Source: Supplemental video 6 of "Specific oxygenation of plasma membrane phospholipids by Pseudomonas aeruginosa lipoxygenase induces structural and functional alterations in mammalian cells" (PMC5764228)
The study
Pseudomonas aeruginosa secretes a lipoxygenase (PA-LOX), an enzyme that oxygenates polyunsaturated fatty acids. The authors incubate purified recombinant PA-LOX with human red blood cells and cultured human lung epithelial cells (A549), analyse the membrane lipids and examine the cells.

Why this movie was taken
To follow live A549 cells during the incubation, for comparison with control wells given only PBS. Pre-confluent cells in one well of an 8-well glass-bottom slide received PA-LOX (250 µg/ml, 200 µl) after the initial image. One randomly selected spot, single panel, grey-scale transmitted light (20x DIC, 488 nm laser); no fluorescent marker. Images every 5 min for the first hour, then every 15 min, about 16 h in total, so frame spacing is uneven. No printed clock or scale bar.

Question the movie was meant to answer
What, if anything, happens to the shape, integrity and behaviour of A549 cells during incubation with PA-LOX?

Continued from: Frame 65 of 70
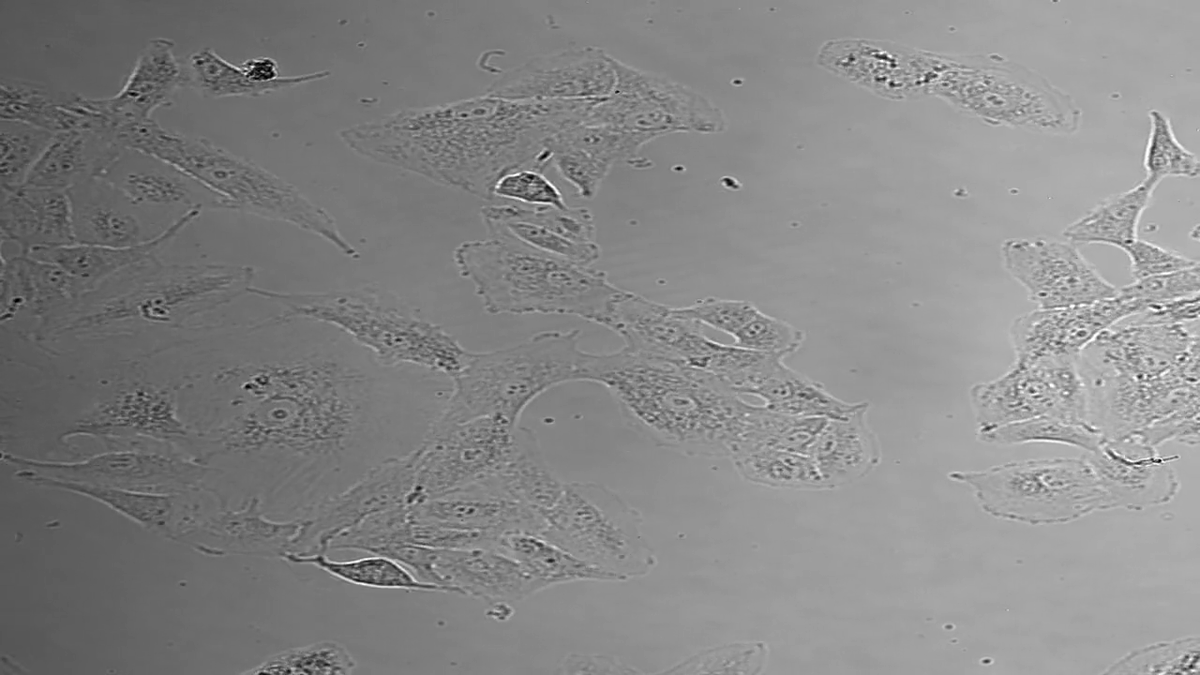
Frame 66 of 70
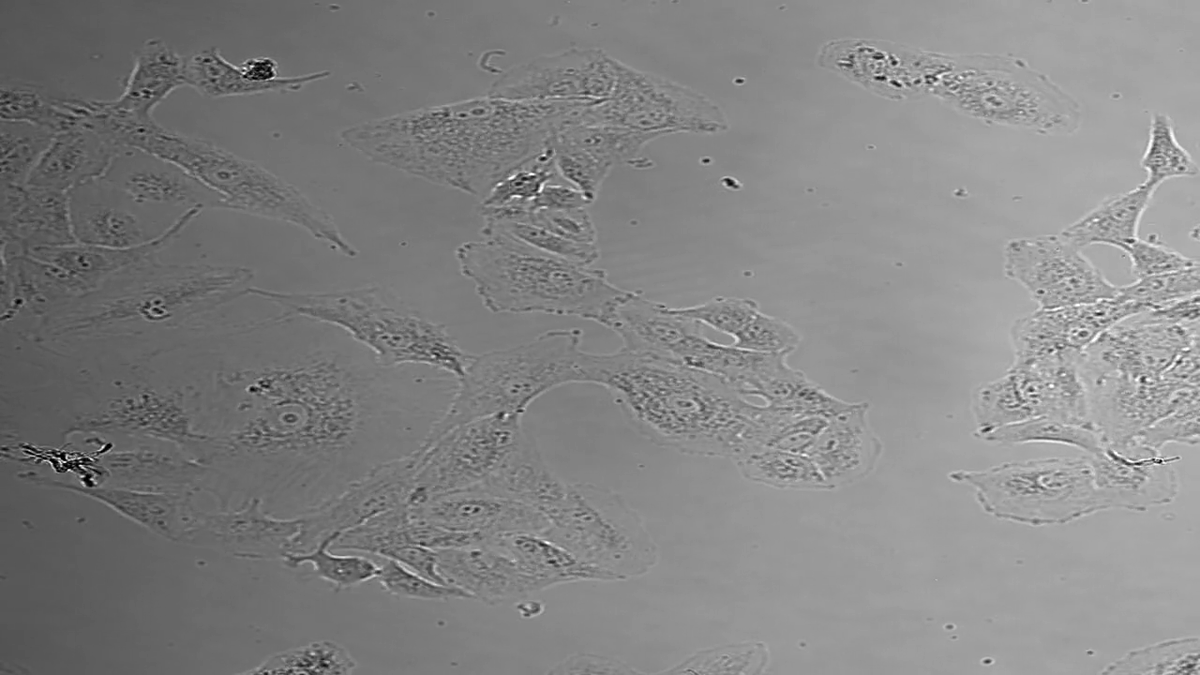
Both A549 cells that had pulled in by 14 hours now appear to have divided, so their contraction was mitotic entry rather than injury. At the compact island's lower edge, the spindle-shaped cell becomes two smaller granular bodies in a single 15-minute step. They lie end to end along the mother's long axis and still meet at a narrow junction, probably the late cytokinetic bridge. This arrangement fits the spindle aligning with the anchored tapered ends, which often guide division in adherent cells. In the upper central island, the dense, sharply bounded cell gives way to two irregular bodies side by side, already losing that sharp outline as they begin to flatten.

A dark, stringy mass appears over the tapered cells beside the giant cell. It is probably the same or similar debris drifting in, because a nucleus remains visible beside it and neighbours keep their footprints. Division therefore persists beyond 14 hours of PA-LOX, without visible lysis.

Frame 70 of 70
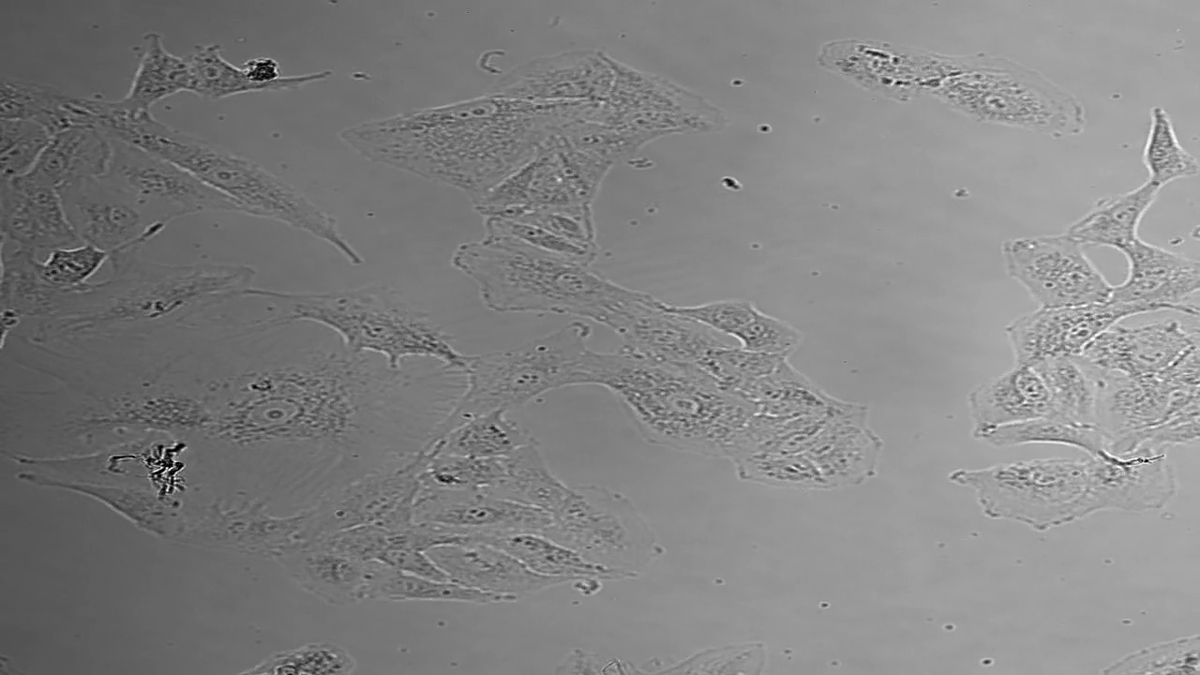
A549 cells are still completing the division cycle at the end of the movie, about 15 hours after PA-LOX was added. In the upper compact island, a spread cell rounds into a sharply bounded oval within 15 minutes. It stays compact and dense for about half an hour, probably while chromosomes align, and then gives way to two granular bodies stacked beside the gap. The daughters at this island's lower edge and those in the upper central island flatten and regain contact with their neighbours, so their adhesions recover within the hour.

A left-island cell contracts into a dense, angular body, leaving a thin process with a thickened tip. Mitotic entry is likely, but the movie ends before its fate is clear.

The stringy mass tumbles over the giant cell and back, while that cell's nucleus stays intact, which supports drifting debris. With no visible lysis or general retraction, this well argues against widespread membrane failure. It cannot exclude sublethal lipid oxidation or, without the PBS wells, altered division rates.

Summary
A549 cells hold to the glass through adhesions, spread by pushing out actin-rich lamellae, and keep contact with neighbours in islands. To divide, they pull in, round up, split and re-spread, which requires an intact membrane and a working cortex. PA-LOX was added after frame 1. Cells stayed attached and ruffled through the first hour, and by about 2 hours two had divided, one with a cortex that blebbed strongly. No further split was seen until about 7.75 hours; meanwhile cells mainly spread and rearranged, and a spindle-shaped cell flattened again. From then to the end at about 15 hours, sixteen more divisions followed, and most daughters flattened within about an hour. By about 12 hours the central and compact islands had met. Dark clumps drifted in and passed over or stuck to cells that stayed intact. No visible cell lysed; one contracted left-island cell remains unresolved, and two cells cut off by the field edge contracted and re-spread.

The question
This movie answers it partly. In this spot, A549 cells kept their shape, integrity and behaviour for about 15 hours with PA-LOX. Frame 16 shows daughters re-spreading where a cell had blebbed into a chain; frame 40 shows two cells split in step among spread neighbours; frames 57 and 70 show spread daughters and joined islands. Retractions followed to their end led to division or re-spreading. So the movie gives no evidence of widespread lysis, blebbing death or detachment. In a companion well that file order places among the PBS controls, a similar number of cells divided, roughly seventeen, and none visibly lysed. This is one spot in one well, so it cannot test a modest change in rate. Nor can transmitted light show whether membrane lipids were oxidised or small permeability leaks occurred; those need lipid analysis and a permeability dye.

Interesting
1. Divisions were unevenly spaced: two by about 2 hours, none between about 2 and 7.75 hours, then sixteen. The probable PBS well also divided mostly late, with well over half its splits after about 10 hours, though it had a few in between. This argues against a PA-LOX-specific delay and suggests chance among few cells, or recovery from handling in both. The timing is fairly sure, the cause is not. Count mitoses across all eight wells, and use a FUCCI reporter.

2. The giant cell never divided, while its granules went from one broad field to two groups, only one around a clear nucleus. It may be polyploid with organelles moving between centres, or a second cell may overlap it. The regrouping is clear, its meaning a guess. Stain DNA, membranes, mitochondria and lysosomes.

3. Large dark clumps drifted in after the start, though smaller dark particles were already present in frame 1, before the enzyme. One clump stayed on the narrow cell pair from about 90 minutes to the end, and a dark filament stayed on the broad cell below the right island while it divided. They may be dead-cell remains or, more speculatively, precipitated enzyme, which would lower the effective dose. The attachment is likely, the identity unknown. Use labelled PA-LOX, a DNA dye and cell-free wells.

